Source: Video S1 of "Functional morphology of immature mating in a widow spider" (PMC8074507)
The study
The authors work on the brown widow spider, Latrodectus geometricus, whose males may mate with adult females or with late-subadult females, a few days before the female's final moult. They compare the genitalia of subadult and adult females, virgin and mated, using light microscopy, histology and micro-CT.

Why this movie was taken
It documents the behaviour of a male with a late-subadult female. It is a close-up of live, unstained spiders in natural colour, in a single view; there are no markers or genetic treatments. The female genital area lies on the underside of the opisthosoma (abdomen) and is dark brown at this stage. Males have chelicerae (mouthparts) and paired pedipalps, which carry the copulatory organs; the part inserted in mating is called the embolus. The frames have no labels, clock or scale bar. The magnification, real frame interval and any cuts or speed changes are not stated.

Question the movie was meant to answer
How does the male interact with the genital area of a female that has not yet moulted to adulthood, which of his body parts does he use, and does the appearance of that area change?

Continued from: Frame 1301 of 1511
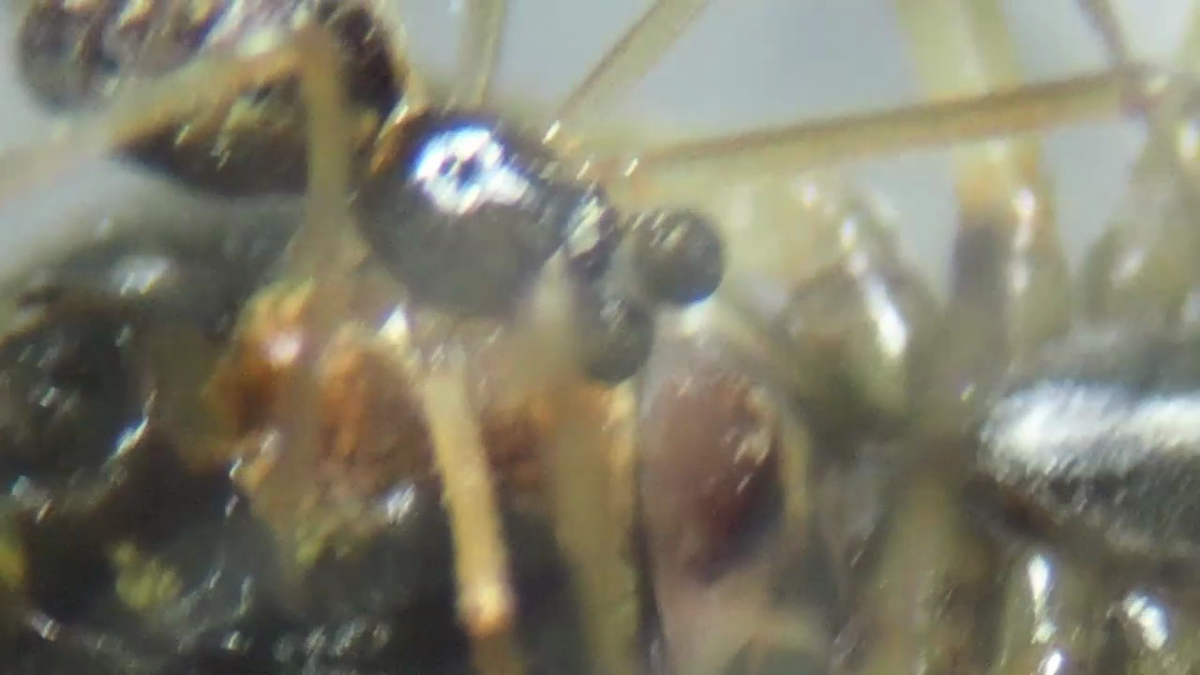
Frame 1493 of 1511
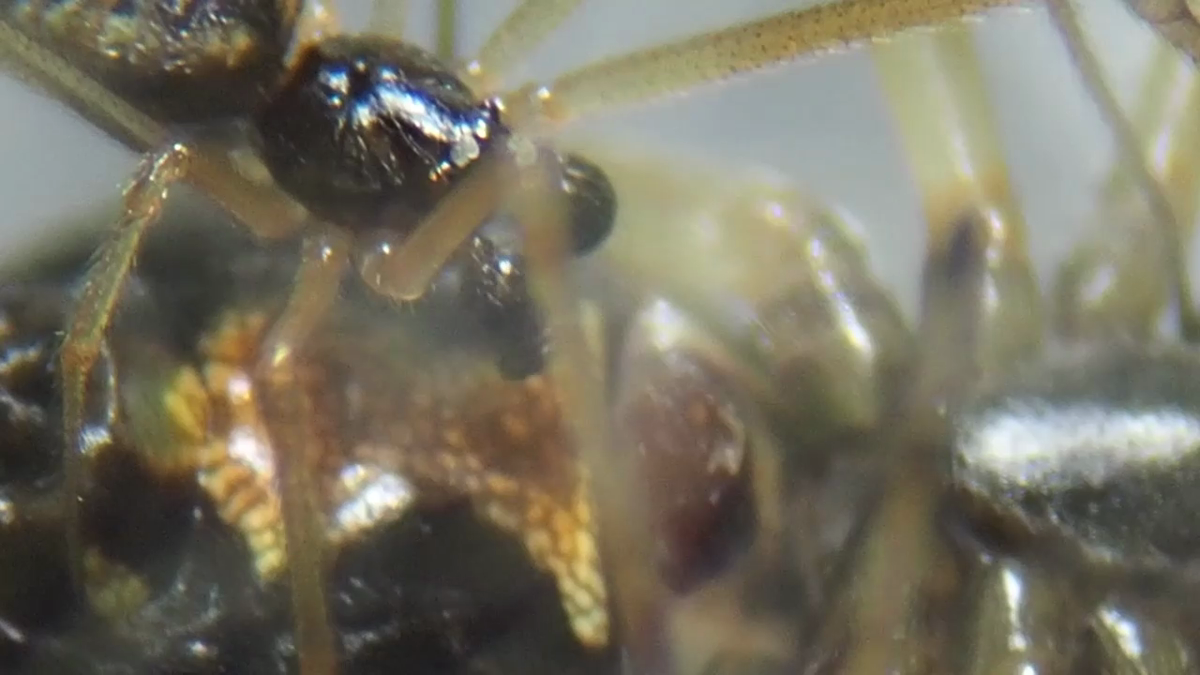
The male has backed slightly away from the genital mound and is between insertions, repeatedly working one palp rather than starting a new coupling. One palp stays beside his face as a compact, dark sphere. The other can be followed as it leaves its place next to the first: its bristly outer part and the dark bulb below it reach down over her hourglass, tuck back, extend, tuck and begin to extend again, always short of the mound. When sharpest, the dark end carries closely stacked rings and a loop at its tip. These are probably turns of the embolus wound back around the bulb, where it lies at rest in this species (PMC11963396); a missing tip could not be judged.

In many spiders, males draw a palp through the chelicerae after copulating, cleaning it and perhaps reseating its parts. The tucks fit this. The extensions start about 100 and 80 frames apart, not far from the earlier pumping rhythm, so continuing pressure pulses are another guess.

The sharper view shows a pale, two-pronged flap on the mound's forward rim, with an oval tan spot and glinting beads behind it. Torn cuticle explains the flap best; the spot could be a gap, a droplet or tissue beneath. She stays still.

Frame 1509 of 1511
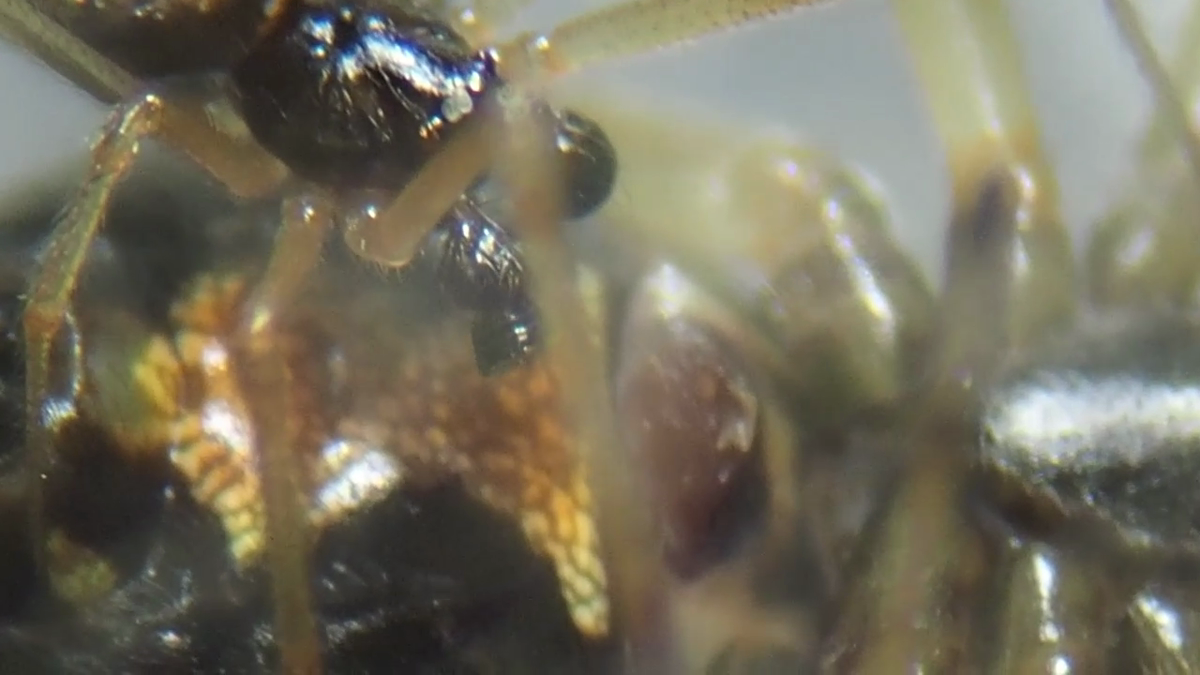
The male stays between insertions, and his only clear action is to finish extending his second palp below his face. It reaches slightly farther over the female's hourglass early in the interval, then holds there, short of her genital mound. Its bristly upper part is probably the cymbium, and its dark, blunt end again bears faint stacked ridges, as expected of a bulb with the embolus wound around it and not of chelicerae. Because the palp does not return to his mouth this time, palp cleaning gains no support. His other palp remains a compact sphere with no visible coil, and his legs stay planted; the remaining shift is camera drift with slight enlargement.

The female stays still. The pale, two-pronged flap keeps its shape and place on the mound, consistent with torn old cuticle. With one frame interval left, the movie gives strong evidence of insertion before her moult and of an opening already present before the coupling. The moment of opening was not seen. His chelicerae came up to the mound earlier, so they are the likelier tool, but the bite itself was never resolved.

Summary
A male widow's pedipalp carries a coiled embolus, which must pass the old cuticle that in a late subadult still covers the nearly finished adult genitalia. In the first shot (frames 1–370) the male swings over a genital mound whose visible side is smooth, and twice brings his chelicerae up to it between spread palps (about 112–150 and 271–310). In the next shot (about 400–709) a fixed, notched tear is already present on the mound's forward rim while he keeps working there. From about 749 to 1180 one bulb stays at her genital region while the free palp snaps out every 72–87 frames; the bulb's translucent dome, probably the haematodocha, rises while that palp is out and sinks while it is folded. At 1241–1249, after further cuts, he lifts away, drawing out a long corkscrew embolus that keeps its turn spacing, so it is probably a fairly stiff coil. By 1269 it is out of view, and through 1509 he stays between insertions, extending and tucking one palp whose ringed end is probably the rewound embolus. She barely moves. Cuts hide unknown intervals, so frame numbers give order, not duration.

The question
Largely answered. He uses both chelicerae and palps. The chelicerae are held at or against the mound in the first shot, though fangs and bite are not resolved; the palps are spread beside it. One bulb is apparently coupled at 749–1180, and the embolus is withdrawn at 1241–1249, which is strong evidence of insertion before her moult. The genital area does change: the mound's visible side is smooth before 370, but a pale, jagged flap lies on its forward rim from about 400 and is still there at 1258–1509. The opening therefore came before the coupling shown, probably during or just after the first shot, although the camera angle differs and its formation is unseen. Other work reports that males of this species bite open the body wall over the genitalia (PMC11963396); the order of events here fits that.

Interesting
1. The free palp and the coupled bulb's dome cycled together with a lag (749–1180): the palp snapped out as the dome began to fill and folded as it began to empty, and the cycle lengthened from about 72 to 87 frames. One haemolymph pressure pulse could drive both, or palp muscles could act separately. I am sure of the rhythm and lag, unsure of the cause. High-speed side views with pressure recording would test it.

2. The embolus kept its turn spacing during withdrawal (1241–1249), suggesting that it unscrews from a matching duct. I am fairly sure of the spacing, less so of the unscrewing. Measuring coil pitch and stiffness, and checking spermathecae for broken tips, would test it. In this species tips typically break off and form plugs, and in immature matings they reached the spermatheca (PMC11963396).

3. The female barely moved throughout, even with torn cuticle. In the related redback, immature females often moved their legs and bodies against mounting males before the first copulation (PMC5725485). She may be accepting the male or be limited by approaching moult; any restraint or anaesthesia is unstated. I am sure of the stillness in view but not its cause. Unrestrained subadults at known days before moult could be compared with adults, scoring their reactions to males and to gentle touch.

